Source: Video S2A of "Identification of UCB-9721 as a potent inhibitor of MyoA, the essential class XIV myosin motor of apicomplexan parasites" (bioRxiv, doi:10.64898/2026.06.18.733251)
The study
The authors work on MyoA, the class XIV myosin motor of the parasite Toxoplasma gondii (TgMyoA). They study small molecules that act on this motor and, by docking, mutagenesis and chemical analogs, ask which residues and chemical groups matter. Recombinant wild-type and mutant motors are compared in a cell-free assay.

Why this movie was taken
It is the wild-type member of a set of three in vitro motility assays; the other two use motors with single amino-acid changes (R249A and E275A). Purified TgMyoA is adsorbed to a glass surface and fluorescently labeled actin filaments are added and filmed. The sample appears to be the vehicle (DMSO) condition, without test compound. Single greyscale panel: bright rods and dots are labeled actin filaments; the myosin itself is not visible. No cells or parasites are present. 150 frames, 640 by 480 pixels; frame interval, total duration and scale are not given, and no clock or scale bar is visible.

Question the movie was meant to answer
How do actin filaments behave on a surface coated with wild-type TgMyoA, and do they bind or change position over time?

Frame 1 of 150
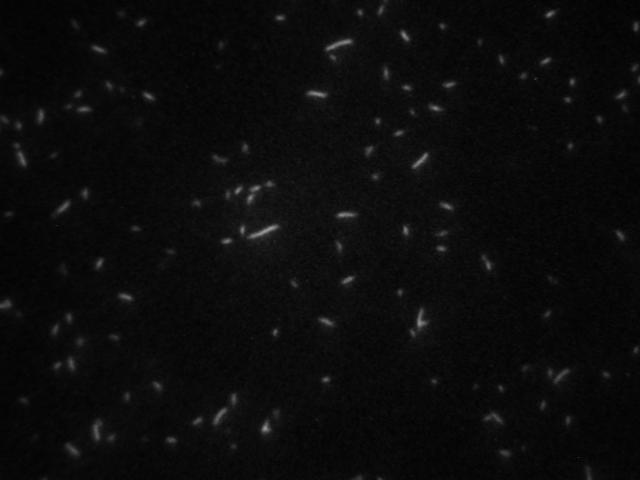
In this reduced system, purified TgMyoA is fixed to glass and actin filaments are the mobile partner. In the parasite, the arrangement is broadly similar: other work places MyoA at the inner membrane complex, where it drives actin rearward and so powers gliding and host-cell invasion. Each ATP cycle lets a head bind actin, swing its light-chain-bearing lever arm and release. Because the motor steps toward the barbed end, an anchored bed of heads should push each filament with its pointed end leading. MyoA is single-headed and strongly bound for only about 1% of its cycle (PMC10185354), so continuous travel needs many heads per filament. The assay therefore tests whether the wild-type motor captures and propels actin, giving the reference for R249A and E275A.

About 120 filaments now lie along the surface, most of them short rods or dots and only about ten long. Many are sharp along their whole length, which suggests they are held flat against the glass, probably by motor heads, although nonspecific sticking would look the same. They point in all directions, as expected for randomly adsorbed motors and no flow alignment, and a few are bent or touching. A single frame cannot show whether the heads are cycling; displacement along the filament axis will be the test.

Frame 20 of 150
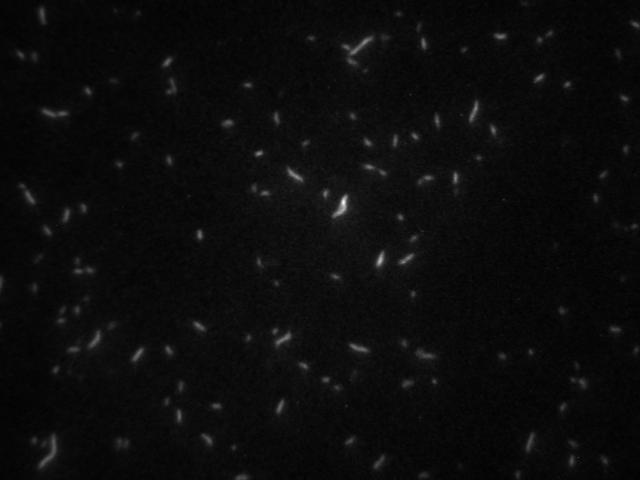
Wild-type TgMyoA is propelling actin: almost every filament has left its starting place, so the heads must be cycling through ATP and not simply holding filaments in rigor. The long filament near the centre advances along its own axis by more than two of its lengths, at a fairly steady pace, then turns. Another long one, near the top, bends into a hook, makes a U-turn and heads back. Others travel in different directions, and a few dots stay exactly put, so flow or stage drift cannot explain the movement. Nonspecific sticking therefore fits only that small minority, perhaps filaments held by inactive heads.

The bends probably arise as the free leading tip fluctuates before the next head captures it, with the rear then drawn along the same path. The central filament's brief Y shape forms as a short filament runs into it, so it looks like crossing, not branching. Filaments stay near the surface as they move, consistent with several heads sharing each one.

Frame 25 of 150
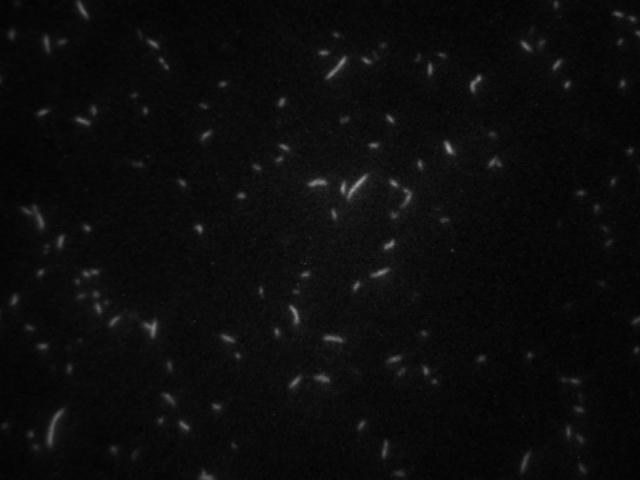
Wild-type TgMyoA keeps filaments gliding at a broadly steady pace, and long filaments cover only slightly more distance than short ones. That fits speed being set mainly by how fast each head cycles and releases actin, with extra heads adding grip more than pace.

The bright central cluster now separates into a long filament and a shorter one moving independently, which supports the earlier crossing reading. The long filament near the top likewise slides clear of its small neighbours. Neither pair stays bundled, so the motors' pull outweighs any sticking between filaments.

Steering still begins at the front. One filament right of centre swings its leading end downward as it glides to the lower left; a short filament then runs into its rear, and the two together look like a single hook. That is an encounter, not a bend. Another, left of centre, swings from oblique to nearly horizontal as its rear follows its front. A few dots remain fixed, probably held by inactive heads or stuck to the glass.

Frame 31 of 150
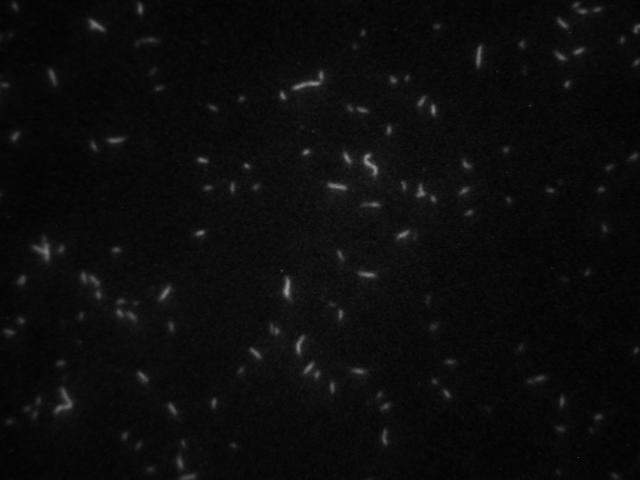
TgMyoA keeps gliding filaments along paths set by their front ends. The long central filament turns sharply at its leading tip, then turns the other way, while its rear keeps advancing and feeds into the first bend, leaving an S. That bend stays nearly in place as actin slides through it, so successive heads probably hold the filament to one track. The tip advances less than the rear during the turn, so an obstructing or slow head at the front may also be buckling it under push from active heads behind. The long filament at lower left folds similarly.

The filament right of centre parts at once from the short one that ran into its rear, meets another short filament at its front, passes it and glides on to the left. Both contacts were brief, so neither neighbour held or redirected it. The apparent upturned end on the long filament near the top is also a short filament running into its rear. Distances covered vary more than I noted earlier, without a clear link to length, and a few dots still do not move.

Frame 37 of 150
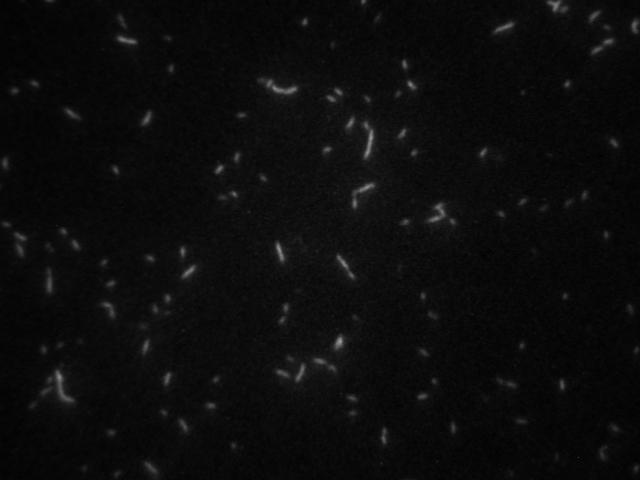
Wild-type TgMyoA now pulls the long central filament out of its S. The fold opens through a hook into an almost straight rod, led by the end that had turned toward the top of the field, with no visible break. Active heads near the front were probably pulling slack through the bend, and actin's stiffness may have helped. If the front was obstructed, as I suggested, it was only briefly. The lower-left filament also opens out.

Crossing filaments keep their own directions. Below the former S, one filament glides right while a shorter one comes in from the other side; they pass through a T into a corner as the shorter one turns. Further down, two others meet, overlap and become a longer composite, probably antiparallel sliding, not growth. Such independent headings fit each filament's polarity setting its direction.

The long upper filament advances steadily by less than its length, its front curving near a short neighbour. A few dots and at least one short rod near the bottom stay fixed.

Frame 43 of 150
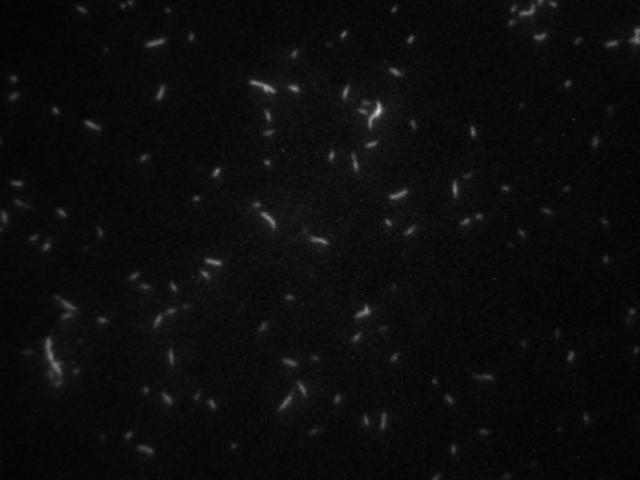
Wild-type TgMyoA carries the paired filaments apart along their own axes. The composite below centre separates into a longer filament heading toward the upper left and a shorter one toward the lower right, which supports antiparallel sliding, not growth. At the corner above, the short partner travels steadily up the field almost straight, while the longer one snakes over, down and up again. Its rear follows each bend, so the front steers without slowing the body much.

The former S filament advances up the field by less than its length among short filaments, and its front then bends again. The long upper filament also covers less than its length as it straightens, while a short neighbour leaves its side. The short partner moves farther than either, so motor grip or drag probably varies locally; contact with other filaments could contribute.

A few dots remain fixed, but the short rod that had been fixed near the bottom starts to creep lengthwise up the field, gathering pace. Its hold was therefore temporary; probably a resisting head let go while active heads kept pulling.

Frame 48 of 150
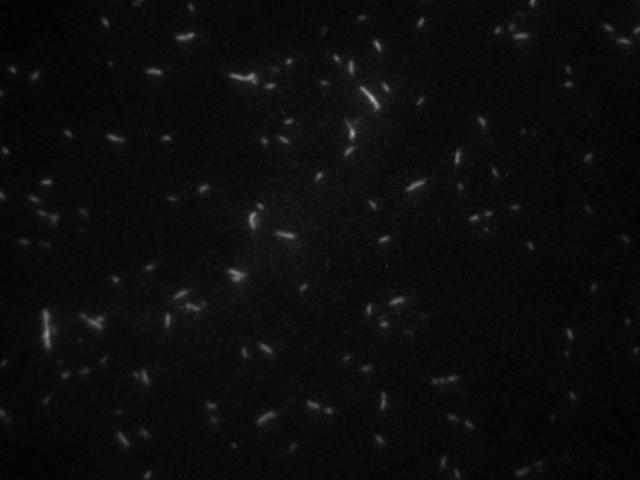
TgMyoA keeps gliding actin, but one filament shows how progress can stall without the motors stopping. Left of centre, beside a nearly fixed dot, a mid-length filament goes from oblique to horizontal, curls its leading end, and finishes as an upright arc, with little net travel. Its rear probably keeps being pushed while the front meets an obstruction or an inactive head; the dot is a candidate, though contact is not clear.

The former S filament turns its front toward the upper left, feeds its rear round the bend and becomes nearly straight, again without breaking. The long lower-left filament likewise straightens as it glides up the field.

Encounters still do not set direction. A short filament slips across the rear of a rod below the former S and clears it. Farther lower left, two short filaments glide rightward at similar speeds and converge; similar polarity could explain their shared direction, and they may yet separate. A dot near the bottom remains fixed.

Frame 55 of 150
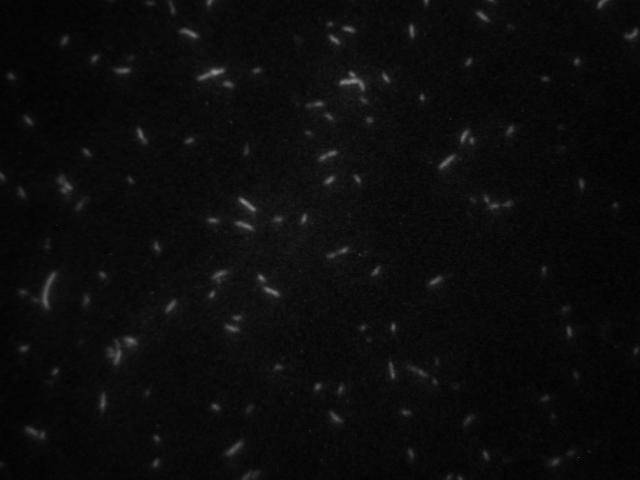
Wild-type TgMyoA frees the stalled filament left of centre. It first flexes from oblique to a hook to an arc with almost no travel, then opens into a straight rod that glides slowly toward the upper left. The neighbouring dot, nearly fixed until then, also drifts off the opposite way. This revises my earlier reading: the dot was probably not a fixed inactive head but a very short filament, perhaps snagged against its neighbour. Another filament passes just below at a steady pace, so the motors in this patch were working and the stall was local.

The former S filament advances slowly toward the upper left, then its front swings left beside a short filament while the rear keeps its old heading, leaving an arch. Contact may have deflected the tip, but random tip motion could do the same.

Overlapping filaments again part: the compact pair below the freed filament resolves into a longer rod and a shorter one following it toward the lower right, consistent with similar polarity along that path.

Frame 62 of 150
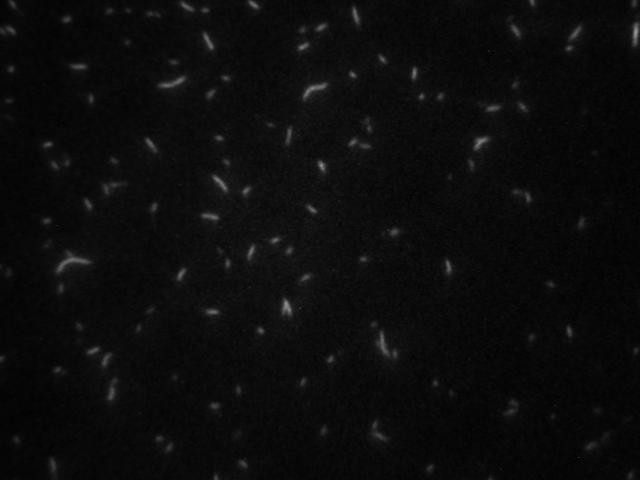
Wild-type TgMyoA moves filaments at unequal speeds even along one track. The short filament trailing the longer rod, below the freed filament, catches up until they form one line, which then shortens and brightens as they overlap before splaying into an inverted V. A shared heading fits my earlier reading of similar polarity; local head density or drag could explain why the leader was slower, since length alone has not predicted speed.

The freed filament keeps gliding toward the upper left. A short filament comes the other way, overlaps the rod below it, slips past the freed filament's rear and continues, while both longer ones hold course, as expected if polarity sets each heading.

The former S filament loses its arch, straightens as it glides left, then bends its front downward. The long lower-left filament turns its front rightward and draws its rear into an arch. A few dots and a short rod at the right stay fixed, still probably stuck or held by inactive heads.

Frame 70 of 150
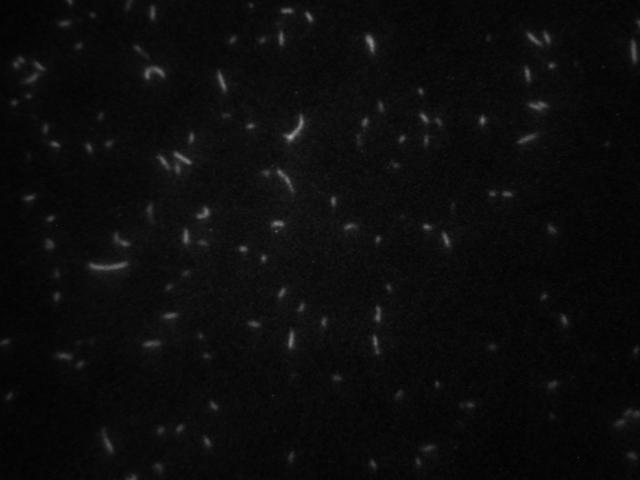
Wild-type TgMyoA again buckles a filament it cannot advance. The rod below the freed filament arches, hooks, takes an S shape and curls tightly, while its centre barely moves. Active heads probably keep pushing against a point held by an inactive head or surface defect. This resembles the freed filament's earlier stall, and other filaments glide nearby, so motor activity has not failed generally.

The freed filament continues toward the upper left and meets another creeping the opposite way; each keeps its course. The former S filament turns down the field, draws its rear through the bend and straightens, then curves toward the lower left. A filament to its left curls its front into an arch as its rear follows.

The inverted V parts: its longer rod glides down, while its short partner leaves leftward. Their shared path was therefore temporary, even if similar polarity explained it. The long lower-left filament glides right by nearly its length as its arch opens. A few dots stay fixed.

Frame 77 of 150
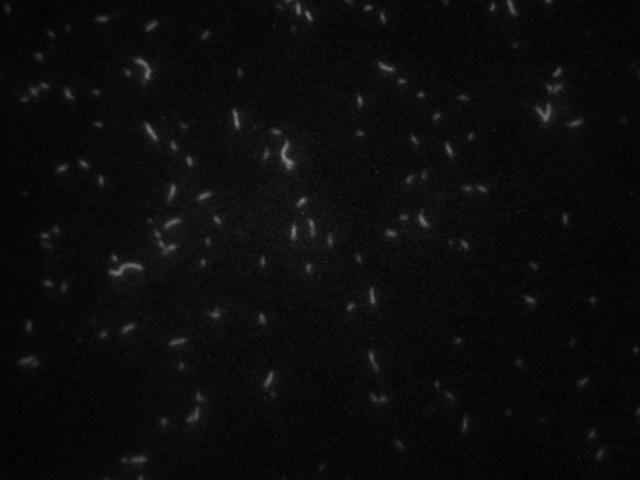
TgMyoA again shows buckling and release. The rod that curled up tightly below the freed filament now opens out, crosses an upright filament moving up the field, making a brief star, and glides leftward. The other turns right as it leaves. The block was therefore temporary; active heads probably pulled the rod past it, or the resisting head let go.

The long lower-left filament first glides rightward almost straight, then its front slows while its rear keeps coming, folding it into a persistent wave. Push from the rear against a resisting front is probable, as in the former S, though no obstacle is visible. Near the upper left, an arched filament changes shape repeatedly with little net travel, so it too is probably held locally.

The freed filament overlaps short neighbours, then continues toward the upper left, faster once clear. Contact may have added drag, but patchy motor density could do the same. The former S filament heads down the field and bends its front rightward, its body following.

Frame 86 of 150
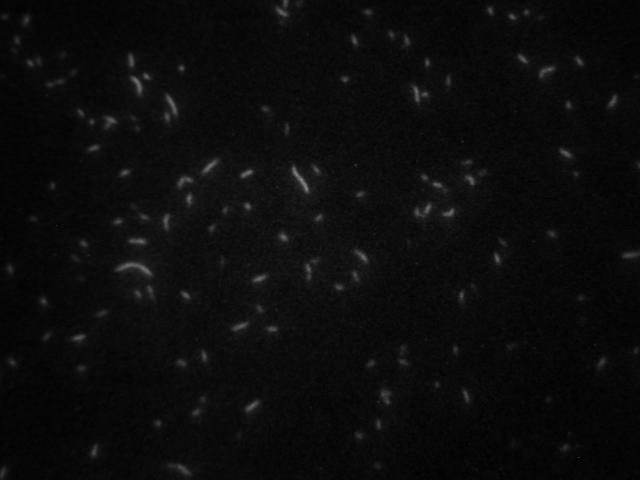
Wild-type TgMyoA again releases stalled filaments, and one release probably costs the filament its rear. The arched filament near the upper left, long held in place, straightens and glides down and to the right, but a short piece at its rear stays behind at the holding point and does not move. The freed rod is shorter and over a quarter dimmer than before the stall, so active heads probably snapped it against a fixed attachment; a separate short filament caught there during the stall is possible. In other motility assays, motor forces and sharp bends also break actin (PMC7948409).

The freed filament passes beside it going the other way without sticking or slowing obviously, as expected if polarity sets each heading.

The long lower-left filament is still hindered: it shifts right by only about a quarter of its length. A short filament crosses its rear and comes out below, then the wave relaxes into one smooth arch as the front turns down. Heads near the front probably took up the slack, with actin's stiffness helping.

The former S filament kinks, its front turning right and then down the field, and straightens as its rear follows. At upper right, the V-shaped pair separates as one filament leaves downward and another upward, so it was an overlap, not a branch.

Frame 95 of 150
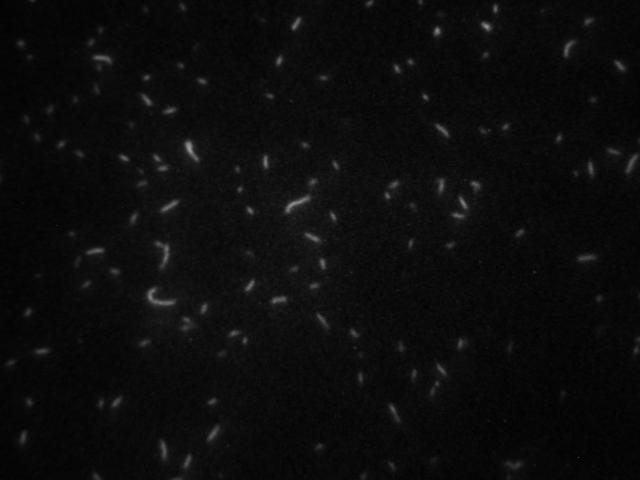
Wild-type TgMyoA moves the hindered lower-left filament on, so the block was temporary. Its arch opens and it glides down the field, then its front nearly halts beside short filaments while the rear keeps coming. The body takes an S, the tip turns right and the rear is drawn into a hook; overall it covers about one length. Active rear heads probably push against a resisting tip until heads on a new heading capture it, though contact with the neighbours is not clear.

Two encounters show filaments sliding along each other. The formerly arched filament, still gliding down, meets a short one coming up; the brighter overlap shifts from its front to its rear. Above the lower-left filament, another short filament passes up a descending rod to its upper end. Antiparallel polarities would explain both.

The former S filament swings through a C shape and straightens toward the lower left, briefly touching a short neighbour without being held.

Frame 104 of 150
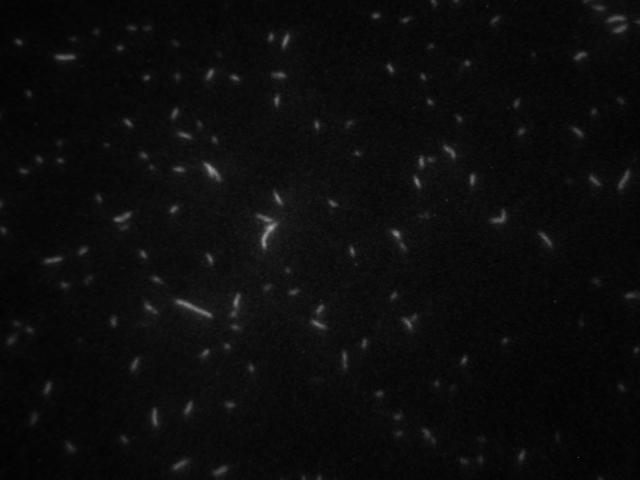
Wild-type TgMyoA releases the hindered lower-left filament. Its hook opens quickly into an almost straight rod, then the filament glides right by about one length, only a little slower than most of the field. Heads along the new heading probably took hold of the tip and drew the slack out.

The former S filament straightens, then meets a short filament that slides leftward across it while a still shorter one edges in from the left. The Y and Z shapes are therefore crossings, not branches. The short filament slides off its rear, and the long one bends its front down the field, so contact did not hold either.

The formerly arched filament keeps gliding down and right. A short one enters from its left and slides forward along it, brightening the overlap. Both move the same way, so similar polarity with unequal speed is likely, and local head density or drag could account for the difference.

The descending rod and its partner are joined by a third short filament arriving from the left; the three line up and part, the partner upward, the newcomer toward the lower left and the rod on down, so the rod did not break. Below the lower-left filament, a short gliding filament stops by about frame 97 and then stays as a fixed dot, probably caught by an inactive head.

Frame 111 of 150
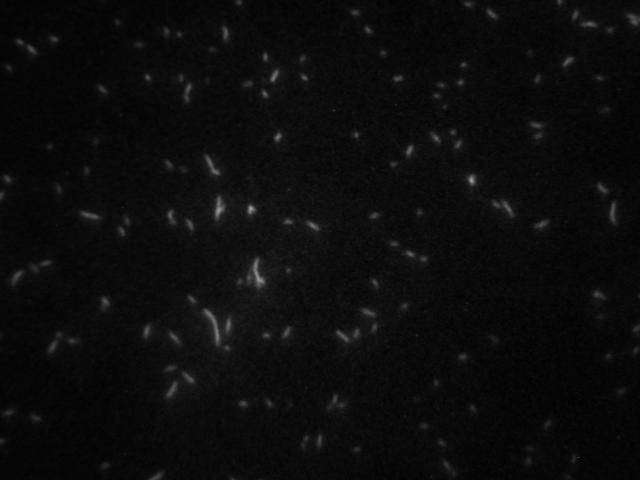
Wild-type TgMyoA drives the lower-left filament into another brief buckle and then onto a new heading. Its nearly straight body ripples, then its front turns down the field and the rear follows into a smooth arc, with both ends advancing by less than its length. The front probably met resistance until heads along the new heading captured it, as at its earlier stalls.

The former S filament straightens out of its crossing and glides down by about one length, bending its front toward a cluster of small pieces. One piece had slid up along a short rod, over it and out at its upper end to meet another, drawing a brief beaded line; this was a crossing, probably antiparallel, not a filament breaking up.

The formerly arched filament swings upright and travels down with its short companion beside it, while another filament follows behind. Their shared heading supports similar polarity. At right, two filaments approach head-on, form a longer composite, overlap and come out on each other's far side, each keeping its heading, as antiparallel sliding predicts.

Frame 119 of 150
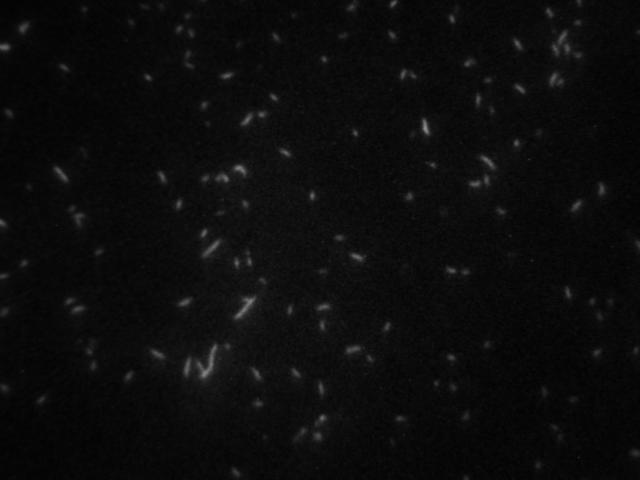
Wild-type TgMyoA now carries three of the longest tracked filaments roughly similar distances, including the repeatedly stalled lower-left one. Its arc straightens and it glides down by just under its length, then bends its front toward the lower left. With the obstruction gone, pace probably depends again mainly on head cycling, although this is a comparison by eye.

The former S filament kinks at its front among the small pieces, then curves into a C and straightens toward the lower left as its rear follows. The pieces separate from it and spread, so they had not trapped it. The formerly arched filament also turns lower left, leaving its short companion behind.

Two short filaments below meet in a Y and part, one toward the upper left and the other up the field. Another short filament then reaches the lower-left filament's front, making a V that is an encounter, not a branch. The dot beside that filament, which had glided in earlier and stopped, stays fixed as it passes, so drift cannot explain the travel.

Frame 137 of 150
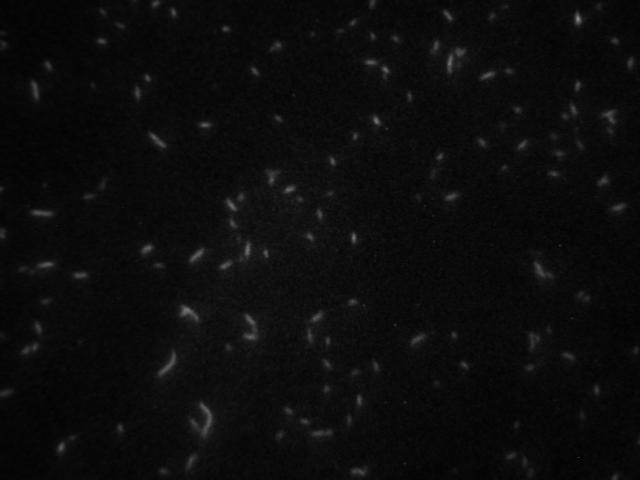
Wild-type TgMyoA is still propelling actin late in the recording, with no obvious general slowdown. The lower-left filament makes a tight turn: its front curls down the field, and its body threads through a hook that stays almost in place. It straightens as it glides down and slightly right, then its front bends lower left beside another short filament. A stationary hook with actin sliding through it again suggests that successive heads hold the rear to the path set by the tip.

The former S filament bends, straightens and glides leftward and down by roughly three lengths. The formerly arched filament swings from lower left to lower right in a smooth arc, while a shorter rod passes close beside it going up the field, so opposite polarities are likely. A short filament, probably its companion, follows and catches up, making a Y that is probably a crossing.

The fixed dot among these filaments has not moved, which again excludes drift.

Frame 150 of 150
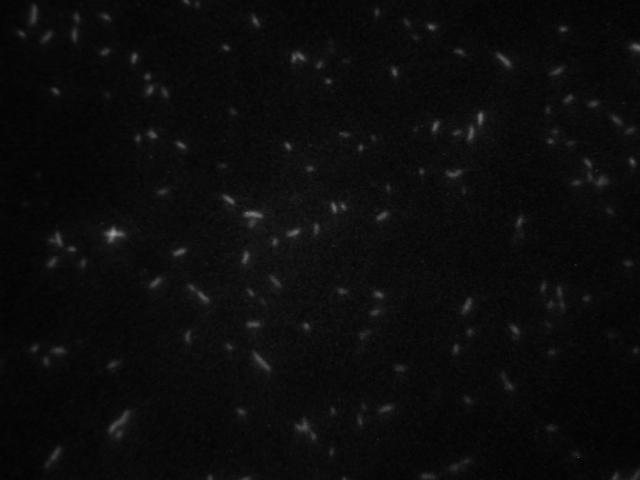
Wild-type TgMyoA keeps propelling actin to the last frame, so ATP supply and motor activity evidently outlast the recording. The lower-left filament bends briefly, straightens and glides almost wholly out of the field at its lower edge. The former S filament covers about two lengths, swinging from lower left to downward and back as its rear follows each turn; it ends beside a short filament, probably another encounter.

The formerly arched filament glides down and right by about three lengths. A shorter one coming from the right crosses it in a V and leaves toward the upper left, as antiparallel polarity would predict. At left, two filaments both travel right and converge into a bright star, probably a crossing, still unresolved at the end.

The fixed dot stays put as the formerly arched filament passes. Overall, wild-type heads bind actin and drive it continuously, at a pace no slower than at the start, with local stalls that clear. That is the reference for R249A and E275A, though without a scale these frames alone give no absolute speed.

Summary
TgMyoA heads fixed to glass bind actin, swing their lever arms and release in an ATP-driven cycle; many heads acting in turn on each filament push it along the surface. Times are frame numbers, as no interval is given. At frame 1, about 120 mostly short filaments lie in random directions. By frame 20 nearly all have left their starting places along their own axes, while a few dots stay fixed, so flow or drift cannot explain the travel. Front ends steer and rears follow: the long central filament folds into an S by frame 31 and is pulled nearly straight by 37. Some filaments stall and buckle, then escape: one left of centre around 44–53, another around 63–73, one near the upper left around 66–82, which leaves a short fixed piece behind, and the long lower-left one repeatedly from about 74 to 111. Where filaments meet, they usually cross or slide past each other and part. About 95% of tracked stretches are moving throughout, and the typical pace is as high at frame 150 as at the start, so ATP and motor activity last.

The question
Filaments bind to wild-type TgMyoA and change position continuously, gliding along their own axes in many directions. The movie answers this clearly for binding and movement. Frames 1 and 20 show almost complete displacement; 31–37 show a bend threaded and straightened; 137–150 show gliding late on, past a dot that stays fixed. Filaments remain near the surface as they travel, which supports attachment through several heads, although the motor itself is unseen and a crowding agent in the buffer, if present, would also help. Scale and interval are missing, so the frames alone give no absolute speed; the authors' description reports an average of 4.6 μm/s, matching an earlier wild-type assay in which 92.5% of filaments moved (PMC10185354). The companion movies show the contrast. With R249A, filaments stay bound but about 94% of tracked stretches do not move; with E275A, filaments creep at about one-eighth of the wild-type distance per frame, in line with the reported 0.0 and 0.6 μm/s if the frame intervals are equal. Dependence on ATP and effects of any compound were not tested in this movie.

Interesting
1. Filaments buckle, then resume (44–53, 63–73). Inactive or slow heads may hold one point while active heads push. Two events support a fixed holding point: the upper-left filament escapes shorter and over a quarter dimmer, leaving a piece that stays put from 83 to the end, and a short gliding filament stops near 97 and never moves again. The first is probably breakage, though a separate short filament caught there is possible. Removing inactive motors by spinning them down with actin and ATP should reduce stalls and breaks.

2. Bends stay nearly in place while actin slides through them (31, 122–130), suggesting that successive heads hold the body to the tip's path. I am fairly confident. Tracking tip and body at several motor densities, with and without methylcellulose, would show how far head spacing and tip fluctuation set the turns.

3. Length affects holding more than pace. Among gliding filaments, typical speed rises only about 10–15% from the shortest to the longer ones, but about 20% of tracked stretches of the shortest are nearly still, against 1–2% of the longer ones. A plausible reason is that one inactive head can hold a short filament with few active heads to oppose it; a few dots followed for a long time weigh heavily, so confidence is moderate. Labelled motors, to count heads per filament, would test it.

